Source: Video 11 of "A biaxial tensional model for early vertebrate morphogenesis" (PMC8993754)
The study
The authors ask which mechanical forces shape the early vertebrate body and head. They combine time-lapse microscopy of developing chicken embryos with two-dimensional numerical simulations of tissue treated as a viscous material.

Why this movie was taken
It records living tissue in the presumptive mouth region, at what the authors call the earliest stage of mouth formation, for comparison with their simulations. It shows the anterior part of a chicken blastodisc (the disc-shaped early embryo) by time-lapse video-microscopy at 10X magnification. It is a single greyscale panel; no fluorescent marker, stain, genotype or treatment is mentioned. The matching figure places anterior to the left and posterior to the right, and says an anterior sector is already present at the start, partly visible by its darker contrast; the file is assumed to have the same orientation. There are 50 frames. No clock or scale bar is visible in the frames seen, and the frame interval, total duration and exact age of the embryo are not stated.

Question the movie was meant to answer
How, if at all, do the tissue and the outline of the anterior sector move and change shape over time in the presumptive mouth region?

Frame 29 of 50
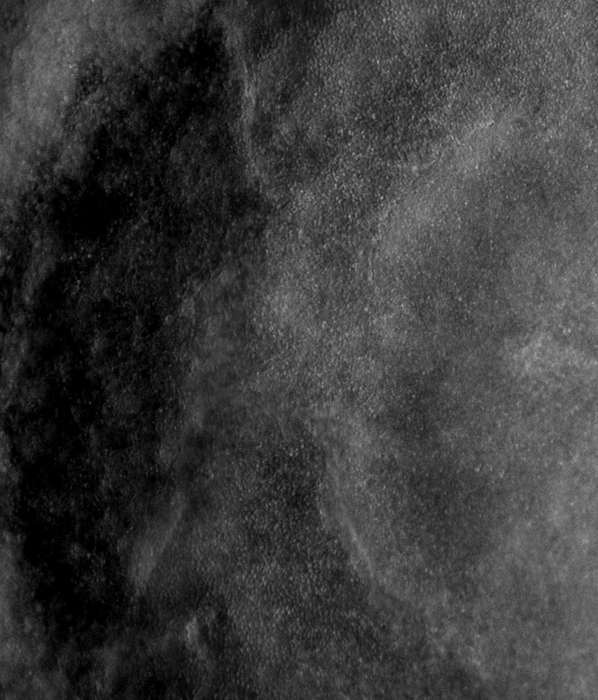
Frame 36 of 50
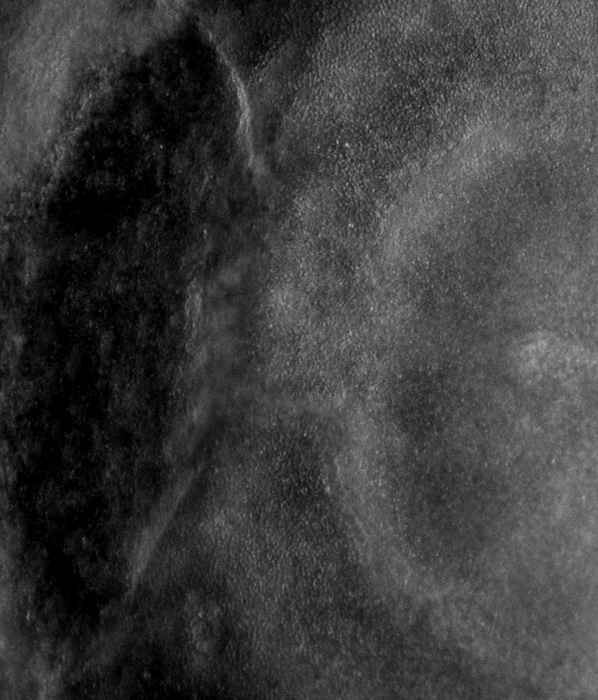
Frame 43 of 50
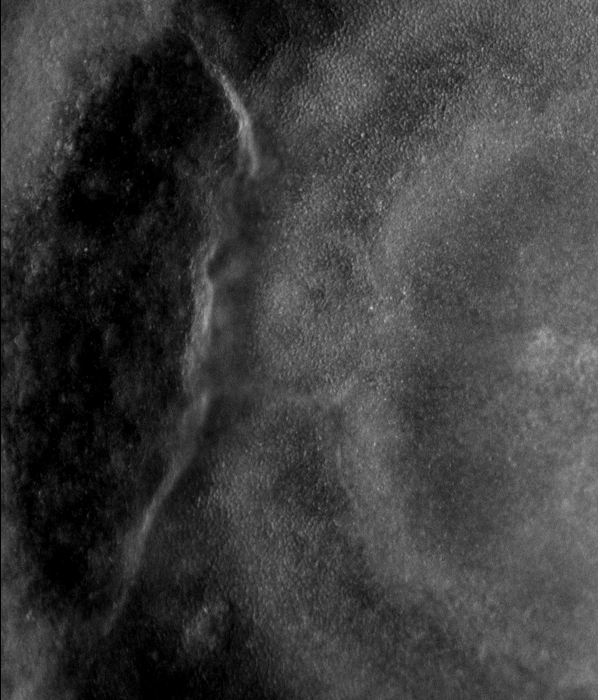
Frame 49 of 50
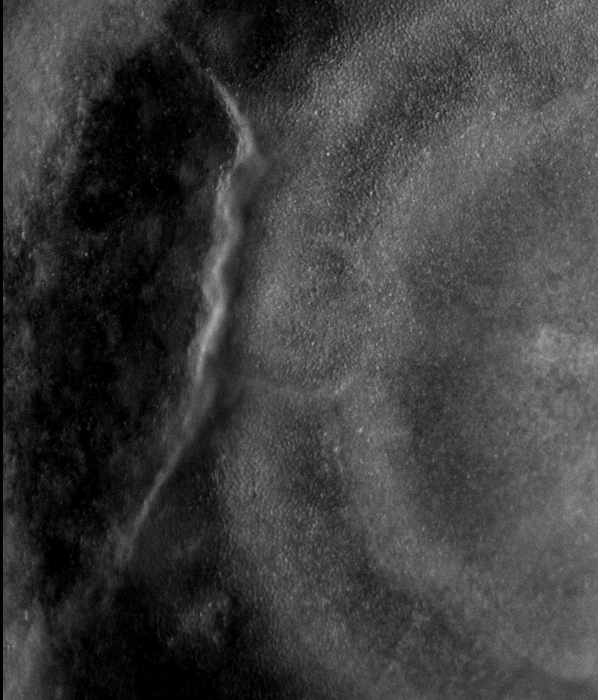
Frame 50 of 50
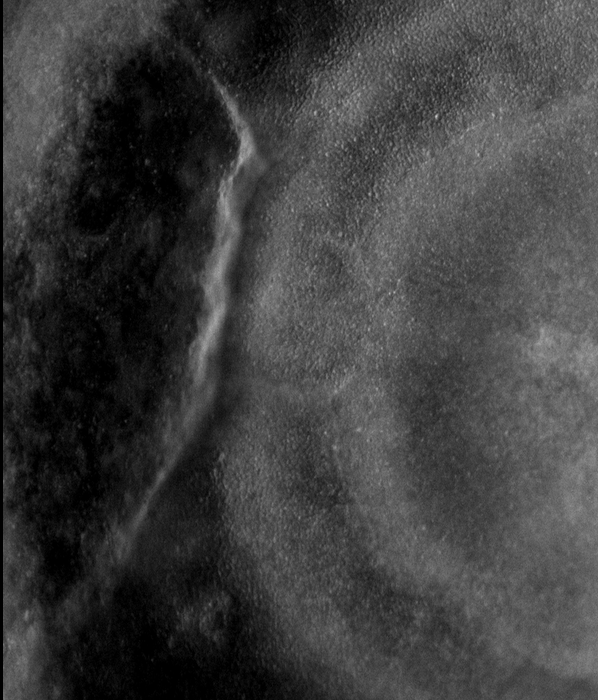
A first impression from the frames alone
The border fold assembles from several fine, partly offset wrinkles and strands that merge into one crease. Seen: short parallel streaks with offset ends line up along the middle border in frames 33-38. Frames 41-45 show a fan of fine curved strands crossing the remaining gap. By frames 47-50 the strands are replaced by one thick bright band. Inference: this resembles a wrinkle-to-fold transition, in which a compressed sheet on a soft support first makes many small wrinkles and then concentrates the deformation into one fold. An advancing hinge of apically constricting cells would more likely extend one continuous line from an end. The strands could instead be rows of aligned cells or deep fibres seen through the sheet. This way of building a fold is not mentioned in the background.

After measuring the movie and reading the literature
A head crease gathers from separate fine streaks
In one living chick embryo, a crease in front of the future head appears as separate pieces and fine parallel streaks that give way to one bright band as tissue converges on it; whether the streaks are true wrinkles or lined-up cells on the side of a single growing fold could not be tested.

The test that would decide this, surface height or sections at the moment the streaks form, cannot be run on this file, and everything about the streaks rests on one embryo.

The movie shows the front of an early chick embryo, where a crease forms between the neural plate region and the dark zone ahead. By position this is probably the head fold (inference); the authors call it the border of the mouth sector.

The look of the event is real. By frame 27 an upper and a lower line are visible with a blank middle. Short offset streaks line up in the middle in frames 33-39, oblique lines cross the upper gap in frames 41-46, and one thick band remains by frames 47-50. Alignment rises from 0.28 at frame 31 to 0.68 at frame 50 while tissue on either side stays at 0.13-0.26. All five sampled rows pass from two nearby peaks to one.

Some measurements go against 'many wrinkles merge'. The number of lines does not rise when streaks appear, and part of its fall is seen in controls. Spacing closes in one row but not in two others, and one weak line simply fades. The lower line is still offset at the end.

Cause is untested. Convergence across the border starts at frames 26-31 and grows tenfold, as either a wrinkled sheet or a single groove would need. While the streaks form, it is spread over about 50 px, mostly behind them and only partly within them. By frames 46-50 it has become a sharp step in the dark strip just behind the bright line, with the anterior lip moving almost as one piece. I favour one groove, with cell rows or texture on its lip made visible by tilt, because the streaks sit at the edge of the belt and are 10-17 um apart, close to cell size. The early broad belt keeps a short wrinkled phase possible, and deeper fibres are not excluded.

Other movies cannot settle it. Of the two that show a head fold forming, Video 1 starts in separate lateral pieces and Video 14 in smooth arcs; neither resolves strands.

Fig. 9a shows the broken line without comment; the text I read does not mention strands. A sister paper already says the lines sharpen and the embryo folds along them (PMC9674774). What is left as new is small: the pieces, the streaks, and the narrowing of convergence.

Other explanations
1. Wrinkle-to-fold transition (about 25%). For: streaks parallel to the crease; compression across it starting with them; a broad belt that later narrows to one step. Against: no rise in line number, no regular train, spacing not steadily closing, cell-scale spacing, strongest convergence beside the streaks. No height data.
2. Deeper fibres, endoderm folds or mesoderm edges seen through the sheet (about 15%). For: unstained transmitted light, several layers. Against: streaks drift in the same direction as the neighbouring anterior texture. Not excluded.
3. A hinge extended from its ends (about 10%). For: upper and lower lines are visible first, and the upper gap fills last. Against: a middle piece brightens separately at y 290-310.
4. Focus or display artefact (<5%). Against: the change is confined to the border. Fine-texture sharpness falls slowly over the whole movie, which does not make streaks.

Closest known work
PMC9674774 (opened, passages): the nearest. Same laboratory and region, probably the same or a sister movie (my inference). It says the lines 'sharpen as the embryo constricts and folds along these lines' and shows PIV. So sharpening and folding along this line are already reported. Left as new: the separate pieces, the parallel streaks, and the narrowing of convergence to a step behind the line.
PMC3960272 (opened, passages): chick proamnion and anterior amnion fold; same region, different event, nothing on crease assembly in the passages read.
PMC13680966 (not opened; abstract): chick spinal neural folds meet at several 'buttoning' contacts; fusion, not creasing.
PMC9187723 (not opened): buckling furrow in Drosophila.
PMC8157956 (not opened): wrinkling of bacterial pellicles, an analogy only.
Searches for chick head-fold mechanics returned no direct study of this step; work outside the open collection is not excluded.

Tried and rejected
Transverse peak counts as a wrinkle count: speckle gives more peaks before the streaks than during, and controls also fall. Ridge threshold as a map of gaps: it misses a lower line visible by eye. An early script failed and was rewritten. Strands in Videos 1, 5, 7 and 14: too coarse or different structures. A focus step at frames 43-45: none. My first statement that convergence was already narrow from frame 37 was too strong; a check supports a sharp step only at frames 46-50.

